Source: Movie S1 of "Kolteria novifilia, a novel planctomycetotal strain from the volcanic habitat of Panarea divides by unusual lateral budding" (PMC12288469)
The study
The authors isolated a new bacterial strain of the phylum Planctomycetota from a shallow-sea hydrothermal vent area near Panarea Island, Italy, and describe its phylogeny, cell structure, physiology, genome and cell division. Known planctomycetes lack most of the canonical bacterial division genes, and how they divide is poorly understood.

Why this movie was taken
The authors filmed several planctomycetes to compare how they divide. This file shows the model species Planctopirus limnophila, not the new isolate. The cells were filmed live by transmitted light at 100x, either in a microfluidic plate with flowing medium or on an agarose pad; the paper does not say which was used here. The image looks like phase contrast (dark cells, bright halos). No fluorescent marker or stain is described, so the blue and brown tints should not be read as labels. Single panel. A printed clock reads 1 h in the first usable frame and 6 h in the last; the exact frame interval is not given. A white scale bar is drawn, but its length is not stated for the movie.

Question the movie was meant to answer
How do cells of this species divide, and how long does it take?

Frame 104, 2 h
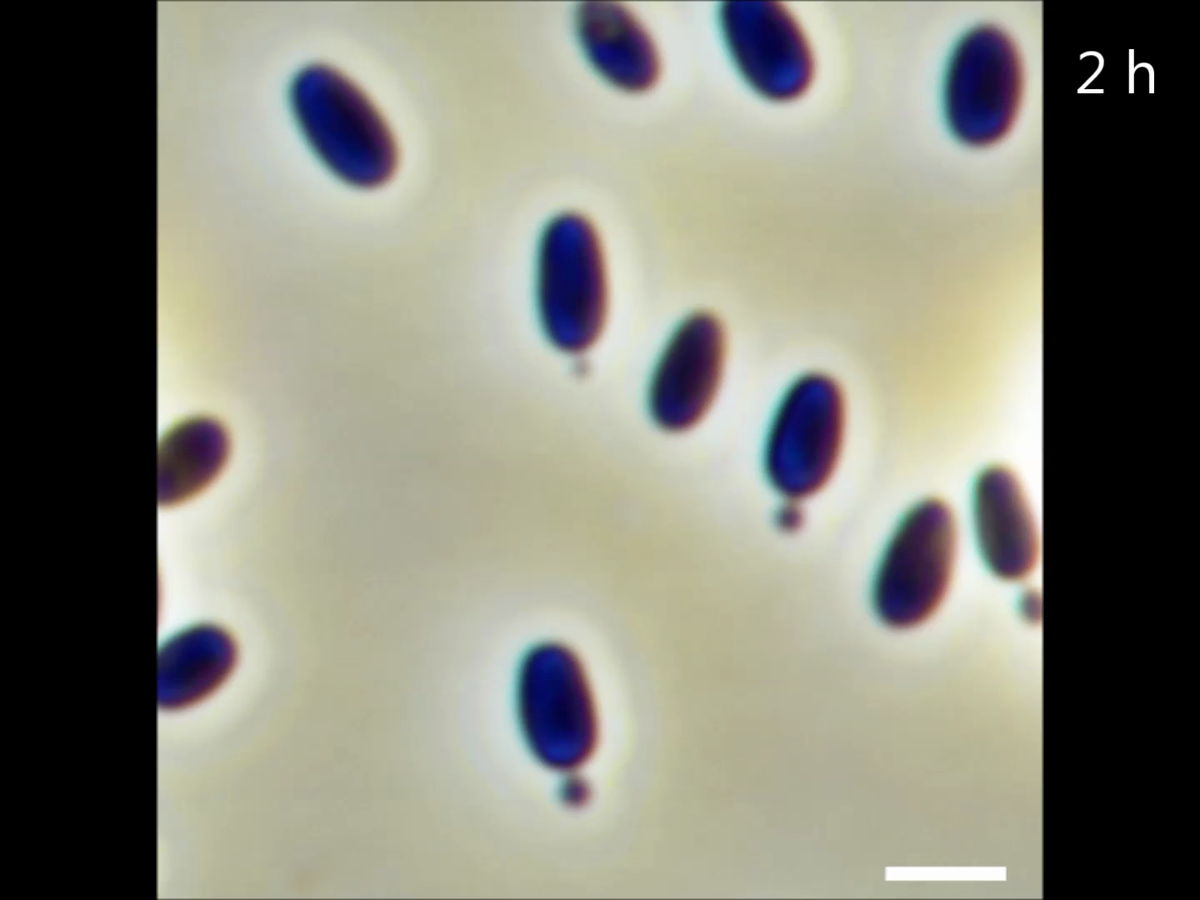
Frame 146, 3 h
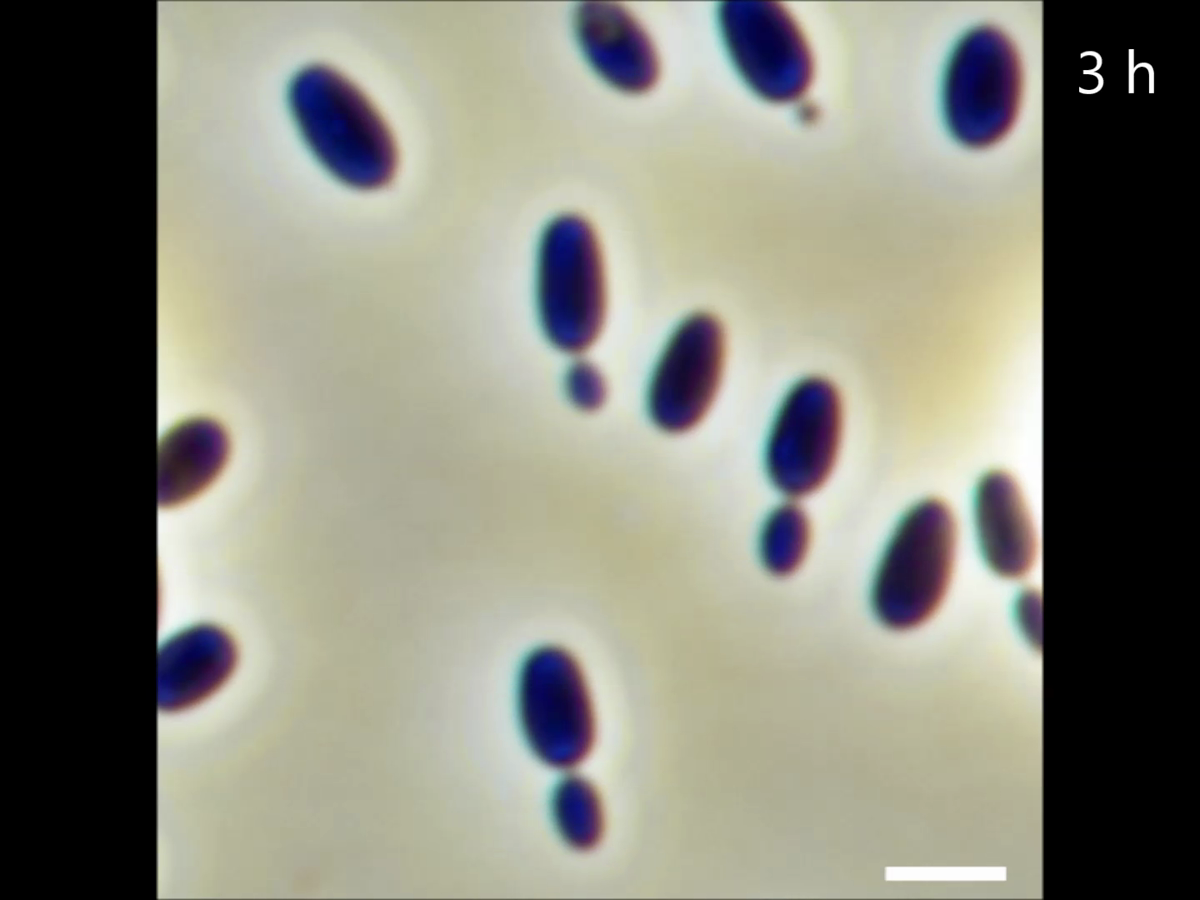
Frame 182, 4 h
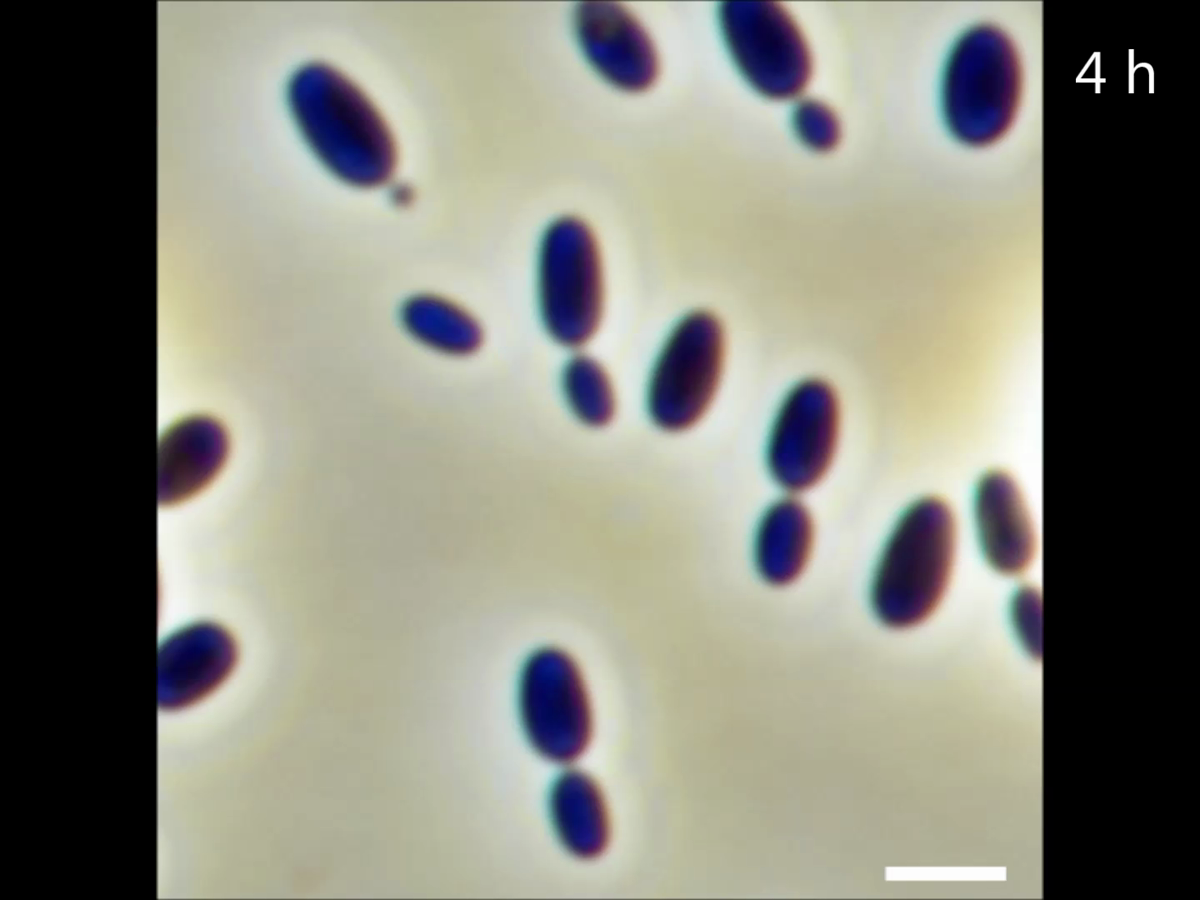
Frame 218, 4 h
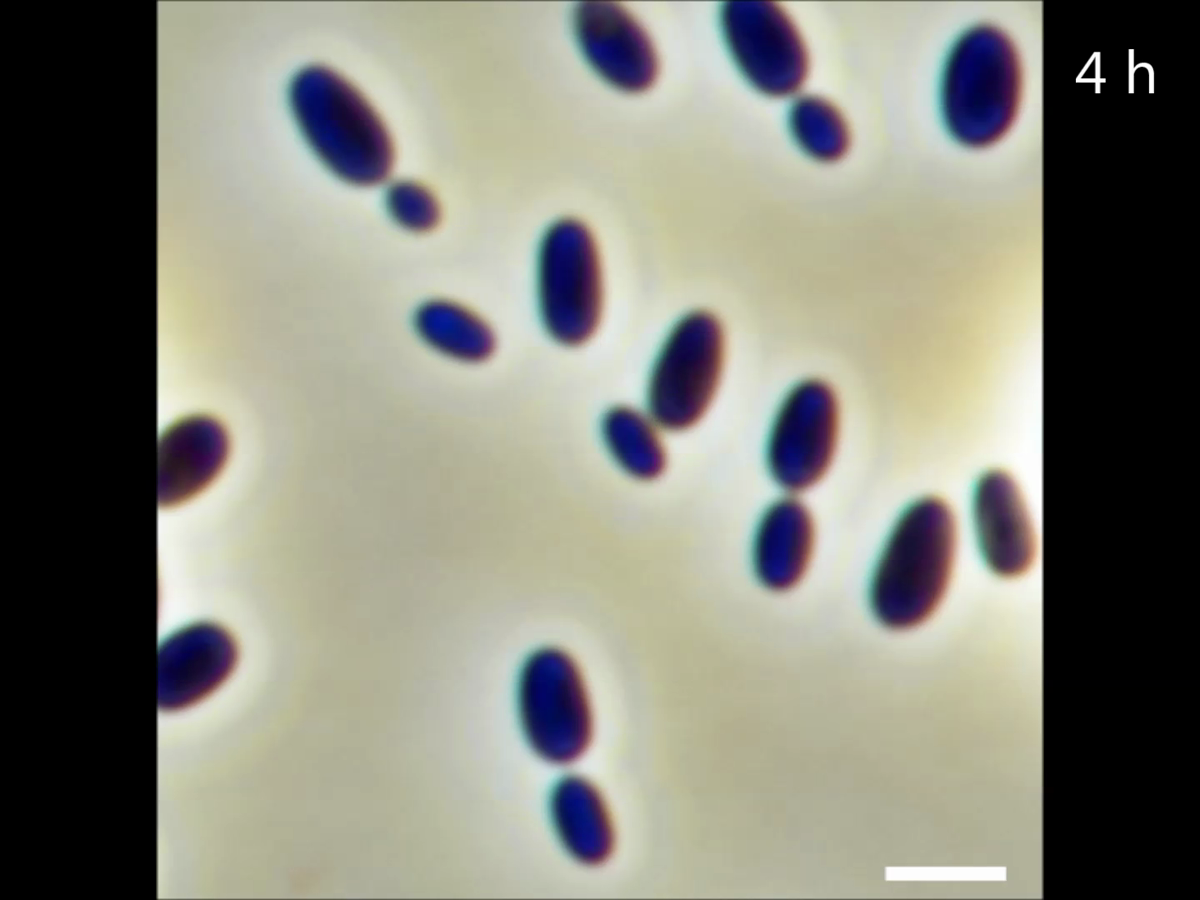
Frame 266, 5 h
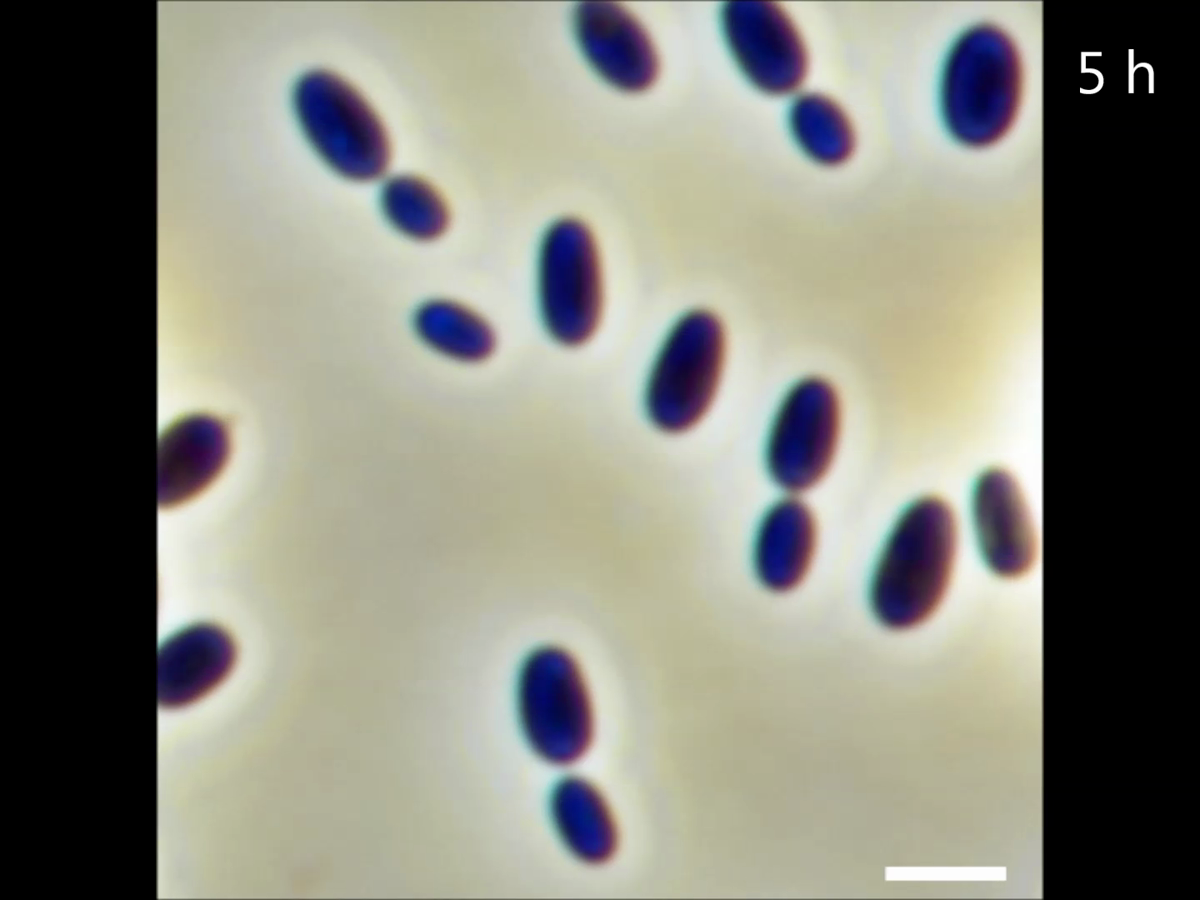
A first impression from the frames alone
Release splits into prompt and long-retained daughters, and the larger and older ones can be the ones retained. Seen: the fourth, upright and sixth mothers shed daughters about two to two and a half clock hours after the bud appears. The lone and third mothers still hold larger daughters after more than four and a half hours, and the fifth holds one after more than three and a half. Inference: release is not set by bud size or age alone. Possible causes are a variable final cutting step, failed chromosome delivery, a closed neck with the daughter stuck by surface material, or a daughter that has not built its flagellum. With three of each the split may be chance.

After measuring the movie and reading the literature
Some bacterial daughters stay after their growth phase ends
In one film of a budding bacterium, six of six mothers stopped or nearly stopped feeding their bud after about 1.3 to 2 hours, but three daughters left within about 45 minutes of that and three were still beside the mother when the film ended 1.8 to 2.8 hours later.

What causes retention is untested here: no movie varies flow or adhesion or marks DNA or membrane. What follows is timing and shape in one film of six Planctopirus limnophila mothers.

The first reader's observation holds. Three of six daughters leave about 2.0, 2.1 and 2.5 h after the bud is visible; the other three are still in place at 3.7 to 4.7 h. Of five daughters that could be sized, the three retained are the largest, one only narrowly.

Outlining the cells adds a clock. All six mothers shrink while the bud fills and then break to a flat or rising size, while three non-budding cells only grow. Refitted without post-release images and at three thresholds, the break comes about 1.3 to 2.0 h after the bud, whatever happens next; the fourth, at the image edge, is the least certain. Departures follow within about 0.2 to 0.7 h. Retained daughters outstay it by 1.8 to 2.8 h. One daughter, the upright, was still slowly enlarging when it left, so the break marks slowing, not always an end.

In two of three retained pairs, lone and fifth, the neck abruptly brightens and the gap widens about 0.4 h after the break, within the range of the departure lags. These look divided but not departed. Against a wider claim, the third pair never clears, the fifth partly closes up again, neither measurable released pair clears before leaving, and phase contrast cannot exclude a thin thread. Touching separate cells can also look joined.

So release is not set by bud age or size alone, as the reader inferred. A stalled cut does not fit two of the three retained cells and may fit the third. Two daughter classes are not established: a memoryless single wait gives this clustering with probability about 0.04 given three exits, but that test was chosen after the fact.

The source paper gives about 3 h 'until release', and Figure 5A appears to show the lone mother, whose daughter never leaves in the film. Mother shrinkage is known in this species (PMC6952346), and long retention of grown daughters is known in Gemmata (PMC2656463). What remains new is modest: both outcomes side by side in P. limnophila, and neck opening without departure in two cells. Scoring neck opening and departure separately in many cells, with flow changed, would test it.

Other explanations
1. Stalled final cut or surviving thin tube: about 20%. For: third neck dark, lone daughter nearly immobile. Against: lone and fifth necks clear and their mothers regrow.
2. One broad waiting time, no classes: cannot be excluded, and may coexist. Simulation with a memoryless wait: exactly three exits, all within 0.56 h, has probability at most 0.011, or 0.039 given three exits. This speaks somewhat against it, but the cut-off was chosen after seeing the data, follow-up times were approximate, and the slower sixth lag (0.63-0.73 h) lies beyond that cut-off. It replaces my earlier hand estimate of 7%.
3. Daughter size or type decides: about 15%. For: ordering of 5 measured daughters. Against: the gap between fifth and sixth is only about 8%.
4. Trapping by the plate or pad: about 20%, overlapping the best explanation. For: the method used is not stated. Against: 3 daughters leave freely and swimmers come and go in the same field.
5. Failed chromosome delivery: untestable, no DNA stain.
6. Tracking, clock or repeated-frame artefact: under 3%; event order does not depend on them.

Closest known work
Nearest: PMC2656463 (opened), Gemmata obscuriglobus: about 12 h from bud to separation, with about 4 h between full bud size and separation; a new bud can form while mother and mature daughter are still in close contact. Same: retention after bud growth. Left as new: a different species, with prompt and retained daughters side by side in one field, and mother shrinkage used as a clock.
PMC6952346 (opened): P. limnophila; mothers grow, bud at peak size, then lose volume. Same as my shrinkage; release timing not treated in what I read.
PMC12288469 (source, opened): one approximate release time, no split.
PMC9568603 (opened): Caulobacter; flagellum starts rotating and bends the pair minutes before separation; pili can hold a cell. Possible parallel, other phylum.
PMC5177795 (opened): Fuerstia; thin tube joins mother and daughter; motile daughters.
PMC13450696 (opened): P. limnophila stalk attaches to surfaces or cells.
PMC11474046, PMC11263347, PMC2818839: abstracts only.

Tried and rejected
Neck darkness as proof of continuity: rejected by touching settled cells. Neck opening before departure in released cells: looked for in upright and sixth, not seen. Two classes: simulation is suggestive but post hoc. First hinge fits included post-release data; refitted without them, which moved the fourth from 2.64 to 2.45 h and showed that the upright daughter was still growing. Stalled cutting for all retained cells: rejected for lone and fifth, open for third. Sizing the fourth daughter: impossible. Sixth's automatic onset at frame 110: patch overlapped the mother; 152-158 used. Movie S3: 2 of 2 measured mothers also stop shrinking and keep daughters to the end; Movie S2 shows 1 retained pair.

